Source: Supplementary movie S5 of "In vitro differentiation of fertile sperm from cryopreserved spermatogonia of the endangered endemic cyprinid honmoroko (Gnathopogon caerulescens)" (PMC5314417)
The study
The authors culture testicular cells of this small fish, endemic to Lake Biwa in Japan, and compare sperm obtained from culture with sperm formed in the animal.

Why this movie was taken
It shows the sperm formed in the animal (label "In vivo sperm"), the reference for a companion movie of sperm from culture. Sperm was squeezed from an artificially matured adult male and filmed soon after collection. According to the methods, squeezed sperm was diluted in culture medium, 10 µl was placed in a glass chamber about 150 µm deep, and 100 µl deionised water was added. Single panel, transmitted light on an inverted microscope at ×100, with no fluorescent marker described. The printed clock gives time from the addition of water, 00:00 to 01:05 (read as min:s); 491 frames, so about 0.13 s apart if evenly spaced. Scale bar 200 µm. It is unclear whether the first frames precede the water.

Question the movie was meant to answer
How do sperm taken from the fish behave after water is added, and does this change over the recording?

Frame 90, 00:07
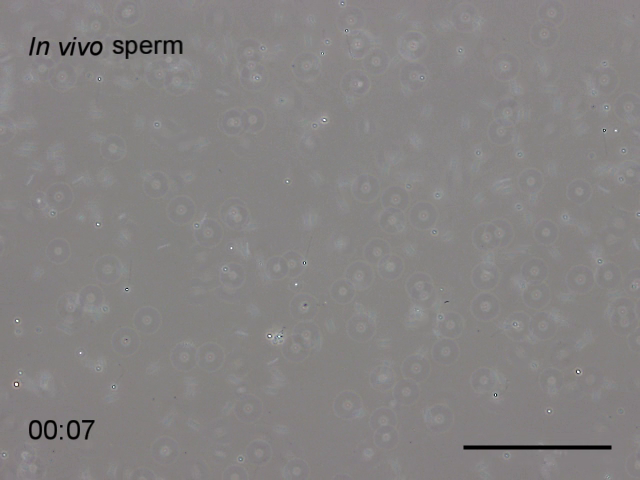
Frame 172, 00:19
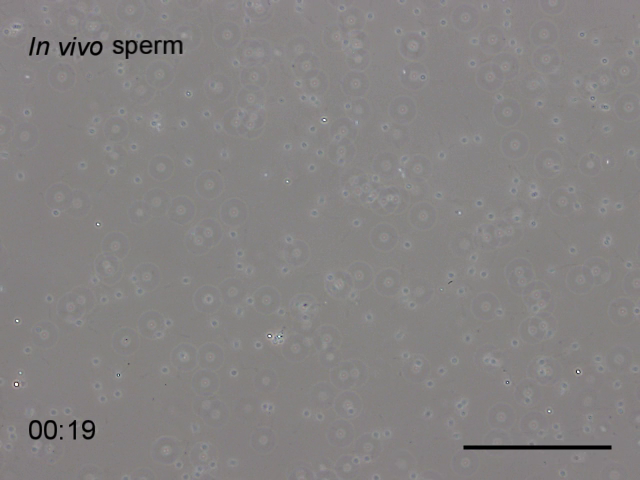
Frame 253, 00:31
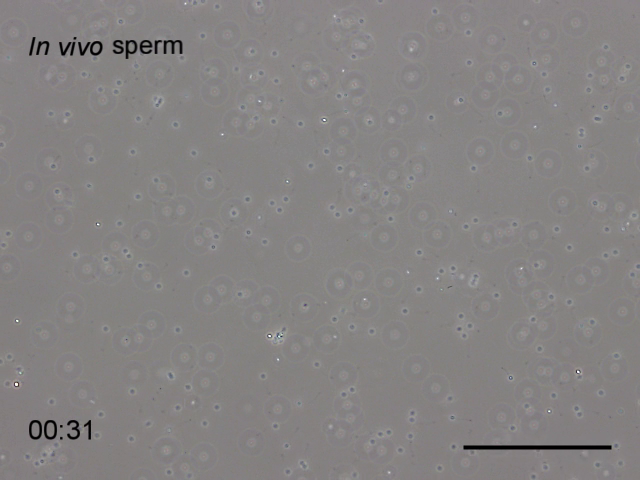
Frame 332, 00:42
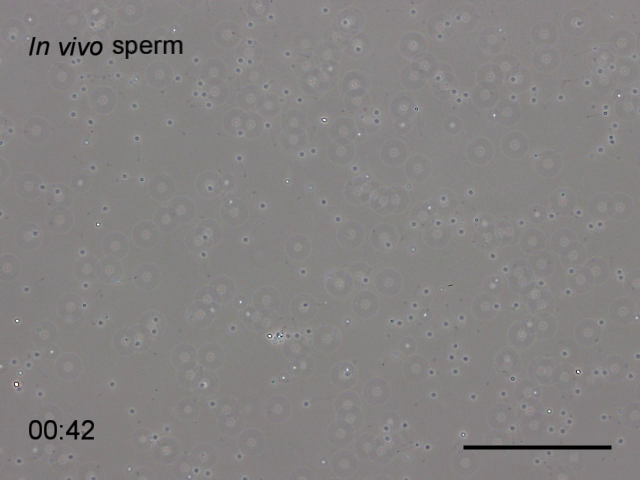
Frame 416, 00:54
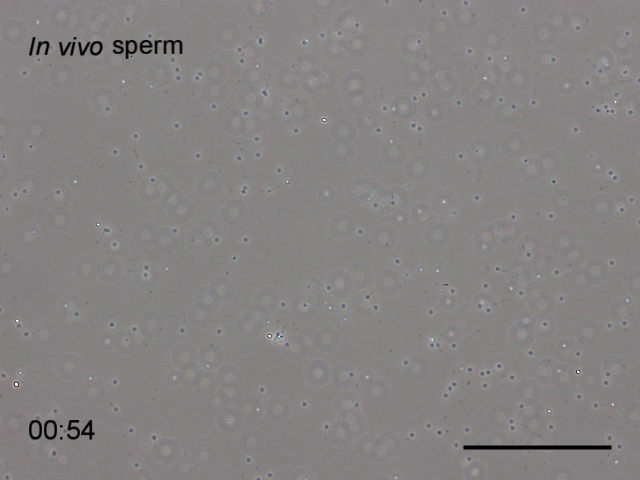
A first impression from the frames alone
A dark knob forms at the flagellar tip in sperm that are barely beating. Seen: flagella that first look like plain straight lines later end in a dark knob, from about 00:10. In one followed cell the head-to-knob distance falls from about 24 to 17 and then 14 µm; another stays near 37 µm. Both are nearly motionless. Established: hypotonic swelling can curl or coil fish sperm tails. Inference: if the knob is a coil, swelling damage does not require prior swimming, so it could run in parallel with ATP loss and help shorten the swimming period. A serious alternative is tilt: residual drift fades at about the same time, so a flagellum no longer laid flat by flow could lift its tip and look shorter with a dark end.

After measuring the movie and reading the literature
Some fish sperm tails shorten in water
In honmoroko sperm put into water, three of six slow-moving tails followed closely grew a dark knob at the tip between about 5 and 20 seconds, and in the two that could be measured the tail in front of the knob became shorter, as if its end were folding or rolling up.

What cannot be settled comes first. There is no focus series, no isotonic sample filmed for the same time, and no magnification that resolves a loop, so neither a coil nor swelling is proved. The evidence is one movie of one sample.

Freshwater fish sperm are switched on by dilution, which also stresses the membrane. The first reader saw dark knobs appear at the tips of nearly still tails. That is real. Of six slow cells followed from the first seconds, three grow a strong knob, one a faint dot and two stay straight until lost at about 12-14 s. In the two knobbing cells that could be traced, visible tail length measured along its curve falls from 33 to 18 µm and from 28 to 17 µm, while the knob darkens. Following the curve matters, because cell A bends and its straight-line length briefly rises again. The first reader's lengths for this cell were pixels labelled as micrometres. A second cell keeps its 35-39 µm.

Before water, seven picked tails end plainly, as do eight at about 3 s; ten picked at about 52 s end in a dark spot, with similar shaft contrast. The choice was not blind, ranges just touch, and a few late tails lack a clear knob. A strict detector finds an excess of about one knob per three in-focus heads late on, but the rise in number is largely sperm settling into focus.

A fold-back or coil of the tail end fits best: a hook precedes the knob in cell A, and tail is lost as the knob grows. Tilt could mimic this and remains open, though heads, shafts and knobs are sharp together. A plain bleb would not shorten the tail. Swelling is a reasonable cause but inferred; ATP loss, calcium, or damage in already dying cells would look the same. That coiling needs no earlier swimming, or helps end swimming, is untested.

The paper does not report it. Its measurements for this experiment, the tracks in Fig. S4 and speeds in Table S1, come from the first 10 s and ignore tail shape. The companion water movie is too crowded to test. The closest opened paper shows hairpin and coiled tails in seabream sperm with blocked aquaporin (PMC11395232). Tip curling in diluted carp sperm is, from memory, classical. What remains is a small living time course in another cyprinid: genuine, but ordinary.

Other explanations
1) TILT, about 15%: a raised tip seen end-on would look dark and short, and tracing in projection cannot exclude it. Against: in-plane hook in cell A; head, shaft and knob sharp together; stationary late cells keep the knob for 60-90 frames.
2) TIP BLEB without folding, about 15%: explains a dark sphere, but not by itself the loss of 11-15 µm of visible tail in 2 cells. A bleb holding a folded tail is possible and counted with the main reading.
3) DEBRIS or other, about 5%: knobs grow in place at the tail end and move with the cell.
4) FOCUS/SETTLING: accounts for much of the rise in knob number, not for the change within followed cells.
5) CAUSE other than swelling (ATP loss, Ca2+, end of beating, membrane damage in already dead cells): not separable here. The followed cells were slow from the start and may be damaged ones.

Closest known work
Nearest opened: PMC11395232 (opened by keyword), gilthead seabream sperm with Aqp3a blocked swell, form hairpins including at the flagellar end inside stretched membrane, and some coil strongly; it links this to failed volume control. Same: distal folding/coiling under osmotic stress. Differs: marine fish, hypertonic seawater, blocked channel, fixed cells in electron microscopy. Left as new here: a time course in living, untreated sperm of one freshwater cyprinid (2 cells measured, 3 of 6 knobbed). PMC8430650 (opened by keyword), trout: osmolality alters swimming; no tip curling in the passages returned. PMC11618158 (opened by keyword), carp sperm respiration: nothing on tail shape. PMC8997045 (not opened, abstract): hypo-osmotic swelling test in cat sperm. From memory only, an untested lead: Perchec, Cosson and colleagues described curled tail tips in carp and other freshwater fish sperm after low-osmolality activation; if right, little but the species and timing is new.

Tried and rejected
Loose detector: null about 0.8 from diffraction rings; not used. Cell B tip search before frame 101 mostly locked onto the shaft; discarded. Automatic tracing of the two straight tails jumped to neighbouring rings or mid-shaft; no lengths from them. Trace of C3 at frame 180 failed. Random 40 heads at frame 400: many with an attached knob, but too crowded for a fraction. S4 as replicate: too dense. Ten searches (19-21, 23-25, 28-30, 35) found no open paper reporting tip curling in a cyprinid; the classical fish-sperm papers are not covered, so this is weak evidence of absence.

